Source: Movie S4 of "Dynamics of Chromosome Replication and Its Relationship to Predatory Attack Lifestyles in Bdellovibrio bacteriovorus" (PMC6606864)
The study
The authors use time-lapse fluorescence microscopy to follow chromosome replication in single cells of Bdellovibrio bacteriovorus, a small predatory bacterium that enters other Gram-negative bacteria and grows inside them. An invaded, rounded prey cell is called a bdelloplast.

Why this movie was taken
It follows an individual predator over a long period with E. coli prey (S17-1 pZMR100 or S17-1, unlabelled, grey in bright field) under a 1% agarose pad in Ca-HEPES buffer; no drug treatment is indicated. The predator is strain HD100 DnaN-mNeonGreen/PilZ-mCherry. Red (PilZ-mCherry) marks predator cytoplasm, mainly in the attack phase and early growth. Green (DnaN-mNeonGreen, the sliding clamp) marks the replication machinery: discrete spots are read as assembled replisomes, diffuse green as unassembled. Single merged panel, one frame every 5 min, printed clock from -25 to 850 min; in the matching figure, 0 min is bdelloplast formation. Scale bar 1 µm.

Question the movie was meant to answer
How do the predator's position, shape and DnaN signal change over time in relation to the prey cells around it?

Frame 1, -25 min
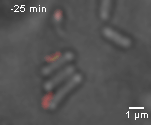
The system is a two-species encounter: small Bdellovibrio attack-phase cells among much larger E. coli rods. From other work, a predator attaches by its non-flagellated pole, squeezes through the outer membrane and wall into the periplasm, and remodels the wall so that the prey rounds into a bdelloplast. It then digests the prey contents and grows as a filament while copying its chromosome many times, and finally divides into several progeny that lyse the shell. Attack-phase cells do not replicate, so DnaN, the clamp that holds polymerase on DNA, should gather into spots only once growth begins inside prey. The movie tests when and where that happens in a single predator.

At 25 minutes before bdelloplast formation, the predators are still in attack phase. PilZ-mCherry fills three short, compact cells: one lies along the flank of the outermost rod in a stack of three prey, one sits by the prey poles at the opposite end of the stack, and one lies apart from the stack. The prey are all still rods, so none has visibly been converted. The flank cell shows a weak, elongated DnaN streak rather than a compact spot, which fits unassembled clamp. Whether either neighbouring predator is firmly attached, or merely touching, cannot be told from one frame.

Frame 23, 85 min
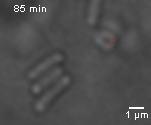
One predator has invaded and is settling in for growth, but the prey it took is the separate rod beyond the stack. The predator is against that rod's flank by -20 min, and the rod shortens and widens from about 2.0 by 0.6 µm at -15 min to 1.6 by 0.9 µm at -5 min, so wall remodelling began before the predator was visibly inside. In other work, two predator endopeptidases cut peptidoglycan crosslinks, which rounds the prey and discourages a second invader (PMC4686830). By 0 min the host measures about 1.5 by 1.0 µm and the predator lies curved against one end, consistent with a periplasmic position. It stays there to 85 min with little clear lengthening.

PilZ-mCherry dims over this time, probably through lower expression or bleaching. DnaN gathers briefly near one end of the attached predator at -15 min, then is undetectable until faint specks flicker at 50 and 75–85 min. Stable replisome assembly is therefore not established. The bdelloplast's hollow look from about 80 min may be prey contents shrinking or a focus shift.

The stacked prey remain rods: a predator roams around the stack until -5 min and is gone by 0 min, so those contacts did not lead to invasion.

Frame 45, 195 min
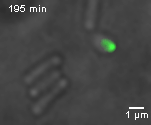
The predator starts copying its chromosome, so it has moved from settling in to growth inside the bdelloplast. A compact DnaN spot appears at one predator end by 90 min, is bright at 95 min and stays there, varying in brightness, to 130 min. This is the first convincing assembled replisome. Related work places initiation at the invasive pole (PMC10294633), but this movie does not identify the pole. At 140 min, and more clearly at 150 min, DnaN stands at both ends, about 50 min after the first spot. In between it drops to one weak spot or spreads into an arc, so a second replisome or a split pair of forks is likely but not steady. By 160 min one spot dominates, with weak signal along the body, and by 175 min two bright spots adjoin.

From 185 min DnaN also fills a broad region, around one bright spot at 195 min, suggesting more free clamp made from prey nutrients, and a thicker or coiling predator. PilZ-mCherry shrinks away from the spot and is no longer detectable from 145 min.

Another PilZ-mCherry-bright predator touches the occupied bdelloplast at 115 min and leaves it by 120 min without invading. The stacked prey remain rods.

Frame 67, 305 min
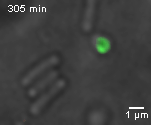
The predator keeps replicating and growing, and DnaN now fills most of the bdelloplast, leaving only a small unlabelled margin. The labelled area rises from about 0.8 µm² at 195 min to 1.1 µm² by 230–235 min and then levels off near 1.1–1.2 µm², consistent with a predator that makes more DnaN until it occupies the space it has. From 255 to 280 min DnaN follows the periphery around a dimmer centre, and it does so again at 300 min. That pattern probably reflects a filament coiled against the shell, although the individual turns are not resolved.

The bright DnaN mass is not steady. It stands at one end at 205, 215 and 230–235 min but is absent at 220–225 min. It gathers into one very bright mass at 285 min, then gives way to mostly diffuse signal by 295–305 min with a weaker bright patch. Overlapping replisomes, movement of the coil or focus could each contribute, so the dimming does not yet show that replication is ending. No separate progeny are visible.

PilZ-mCherry-bright predators pass through at 250–260 min. One touches the flank of the outermost stacked rod at 260 min and is gone by 265 min, and the stacked prey remain rods.

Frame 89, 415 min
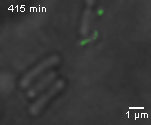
The predator leaves its first host between 405 and 415 min, apparently as one undivided filament. At 325–340 min DnaN concentrates in a bright mass at one end while the peripheral signal shrinks, and at 345 min a second DnaN body stands at the opposite end of the shell across a dark gap. The far body brightens by 380 min, and the other is briefly two-lobed at 385 min. These bodies look like separate progeny, but at 400–405 min DnaN joins them along one side of the shell. They are better read as the ends or turns of a curved filament, some viewed end-on.

At 410 min one end protrudes beside the neighbouring rod while the rest still lies in the shell. At 415 min the shell's outline is gone and three DnaN patches lie in one line, two on a body visible in bright field and a round one farther along the rod. Together they span about 3 µm, as expected for one filament with patchy clamp. Its middle is not visible along the whole length, so a detached daughter cannot be excluded from this frame alone.

The patches are dim at 415 min, which may mean replisome disassembly or a filament partly out of focus. Septa are not resolved. PilZ-mCherry remains undetectable, and the stacked prey are still rods.

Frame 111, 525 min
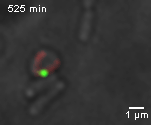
The predator crosses to a second prey cell and enters it as one undivided filament. The filament is about 2.9 µm long at 420 min and 3.1 µm at 425 min, matching the 415 min span only if the round DnaN body is counted as its trailing end. That end had emerged first, so the filament apparently reversed and led with the other end. Other work links prey exit on surfaces to gliding (PMC9140294), a plausible mechanism here.

The front reaches the stack by 425–430 min and slides between the outermost rod and its neighbour by 455–460 min. That prey is still a rod at 460 min, broadens by 470 and is round by 475–480 min while the filament's rear is still outside. By 490 min the whole filament is curved inside. The rounding again suggests wall remodelling, so a long filament retains invasive ability. Premature exit from an exhausted prey is plausible.

DnaN keeps a bright cluster near the leading part of the free filament at 420–450 min, so leaving the host did not disperse it. It forms spots near both ends at 480–490 min, weakens by 495–505, and is one bright spot near the bend from 510 to 525 min. Replication probably continues or resumes.

PilZ-mCherry is first detectable at 455 min, some 40 min after exit, and is still rising at 525 min, perhaps partial re-entry into attack-phase expression with slow reporter build-up.

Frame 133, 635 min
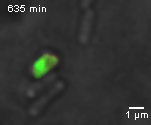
The predator is running a second growth phase in its new host, and this time replication probably occurs at several sites along one filament. The single DnaN spot at 525 min gives way by 545 min to one spot along one arm of the U-shaped filament, with faint patches near the bend. By 560 min DnaN marks both arms and the bend, one arm brightens strongly at 565–575 min, and by 580 min the bend and the other arm carry the bright spots. Separate replisomes on several chromosome copies are the likely reading, although the patches change too fast to count.

Diffuse clamp then rises quickly, lines the whole filament by 595 min and fills most of the bdelloplast by 615 min. This is about 105–125 min after the filament was fully inside, against roughly 230 min in the first host. The filament still measures about 3 µm at 545 min, so it entered with its length already made, which could explain the speed. It then thickens and presses the host from nearly round at 530 min to an oval about 2.5 by 1.5 µm by 605 min.

PilZ-mCherry stays high to 575 min and falls by about a fifth by 605–635 min, but is not lost, so the return to growth lowers it only slowly. No division is visible, and the two remaining stacked prey are still rods.

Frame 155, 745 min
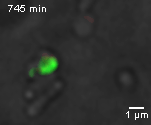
The predator is still in late growth in its second host and is reorganizing its long filament, but division is not established. DnaN at first fills most of the bdelloplast. By 685 min both the signal and the host outline are pinched into two lobes, with a bright DnaN body at each end to 695 min. The bright mass then shifts between lobes, lying farther inward by 725–735 min. Clustered replisomes could produce it, but at its largest it better fits an end-on coil, since the filament evidently moves. A small, dim segment lies apart from the main mass at 740–745 min, in a part of the host that was empty of DnaN at 730–735 min. An end of the filament sliding back in explains this better than a daughter pinching off. PilZ-mCherry keeps falling and is faint by 745 min.

Nearby, another predator invades the rod beside the first host's former site. A short cell lies along its flank at 685–690 min, and the rod, about 2.6 µm long at 680 min, is a round bdelloplast about 1.3 µm long by 695 min. PilZ-mCherry appears as a speck at its edge at 695 min and outlines a curved cell there from 710 min. That cell shows no detectable DnaN spot through 745 min, as expected so early. A different PilZ-mCherry-marked predator sits near the stack at 685–710 min without invading, and the two stacked prey remain rods.

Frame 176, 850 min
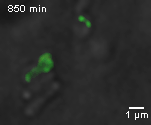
The long filament begins to open out of its second host as the movie ends, still without resolved progeny. It withdraws into one lobe of the host by 750 min, leaving the other lobe visible as an empty shell, while a faint end slips in and out of that lobe at 760–770 min. DnaN packs into one very bright mass through 820 min, consistent with a tightly coiled or end-on body. Between 820 and 825 min the occupied lobe abruptly loses its sharp outline and the filament spreads from it, so the shell probably opens then. By 850 min a loop occupies the old position and an arm about 1 µm long reaches back through the emptied lobe.

DnaN becomes dimmer and diffuse after 820 min, though a bright spot persists at 835–840 min, probably from uncoiling plus some replisome disassembly. PilZ-mCherry is barely detectable from 790 min and shows no clear return, so attack-phase expression has not visibly resumed. Full escape is not shown.

The newer predator starts replicating: a DnaN spot appears at one end by 770 min, about 75 min after its host rounded, similar to the first cycle. The spot brightens from 810 min, and two spots stand toward opposite ends by 835 min and again at 850 min. One replisome probably separated or a second assembled, as PilZ-mCherry faded.

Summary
*Bdellovibrio* alternates between a compact hunting form, which does not copy its chromosome, and a replicating filament fed by prey. At -25 min, PilZ-mCherry filled short predators beside rod-shaped *E. coli*. One predator settled in a separate rod, which shortened from 2.0 to 1.6 µm by -5 min and was a bdelloplast by 0 min. PilZ-mCherry faded, and a stable DnaN spot stood at one predator end from 90–95 min. DnaN marked two ends at 140–150 min, then spread through most of the bdelloplast by 230–305 min, fitting a growing, coiled filament.

The predator left the spent host between 405 and 415 min as an apparently undivided filament about 3 µm long. It reached the stack by 425–430 min. The outermost prey rounded by 475–480 min with the filament's rear still outside, and held the whole filament by 490 min. DnaN marked several sites at 560–580 min and filled most of the host by 615 min. The second shell lost its outline at 820–825 min and the filament was opening out at 850 min, without resolved progeny. Another predator rounded a different rod by 695 min and showed DnaN from 770 min.

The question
Mostly answered for position and shape. The predator moved from a first prey (0–405 min) to a second (430–490 min onward). Shape went from short cell to coiled filament, free filament, U-shape, coil, then an opening loop. DnaN followed growth inside prey: only flickers to 85 min, a spot from 90–95 min, multiple sites at 140–150 and 560–580 min. Exit did not disperse it, because the free filament carried a bright cluster at 420–450 min. It became dimmer and more diffuse after 820 min. The newer predator repeated the early delay (695 to 770 min). Replisome number, coil turns and septa are not resolved once diffuse clamp fills the host, so the end of replication and division remain unproven.

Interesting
1. An apparently undivided filament invaded a second prey. Exit may not require septation, perhaps when a small prey runs out early. I am fairly confident that no daughter separated: the round body at 415 min must be counted to give the filament its 3 µm length five to ten minutes later. Septa were not imaged. A membrane dye or FtsZ reporter, with small versus large prey, would test this.

2. The second cycle skipped the long delay: DnaN spots were present on entry, and clamp filled the host 105–125 min later, against about 230 min. The study's supplement also reports earlier first replisomes in newly released cells (23 ± 11 min) than in free-living ones (74 ± 26 min). Inherited clamp, chromosomes and cell length could explain the filament's head start. Confidence is low from one cell. Origin labels could count chromosomes across many re-invasions.

3. PilZ-mCherry reappeared at 455 min, about 40 min after exit and without visible division. It kept rising inside the second host to about 530–545 min, then declined to near nothing by 800 min. Leaving prey may trigger attack-phase expression, with a lag from reporter build-up, but contact with new prey is an alternative. Confidence is moderate to low. Separate channels and a fast, short-lived attack-phase reporter, with division blocked and new prey withheld, would test it.

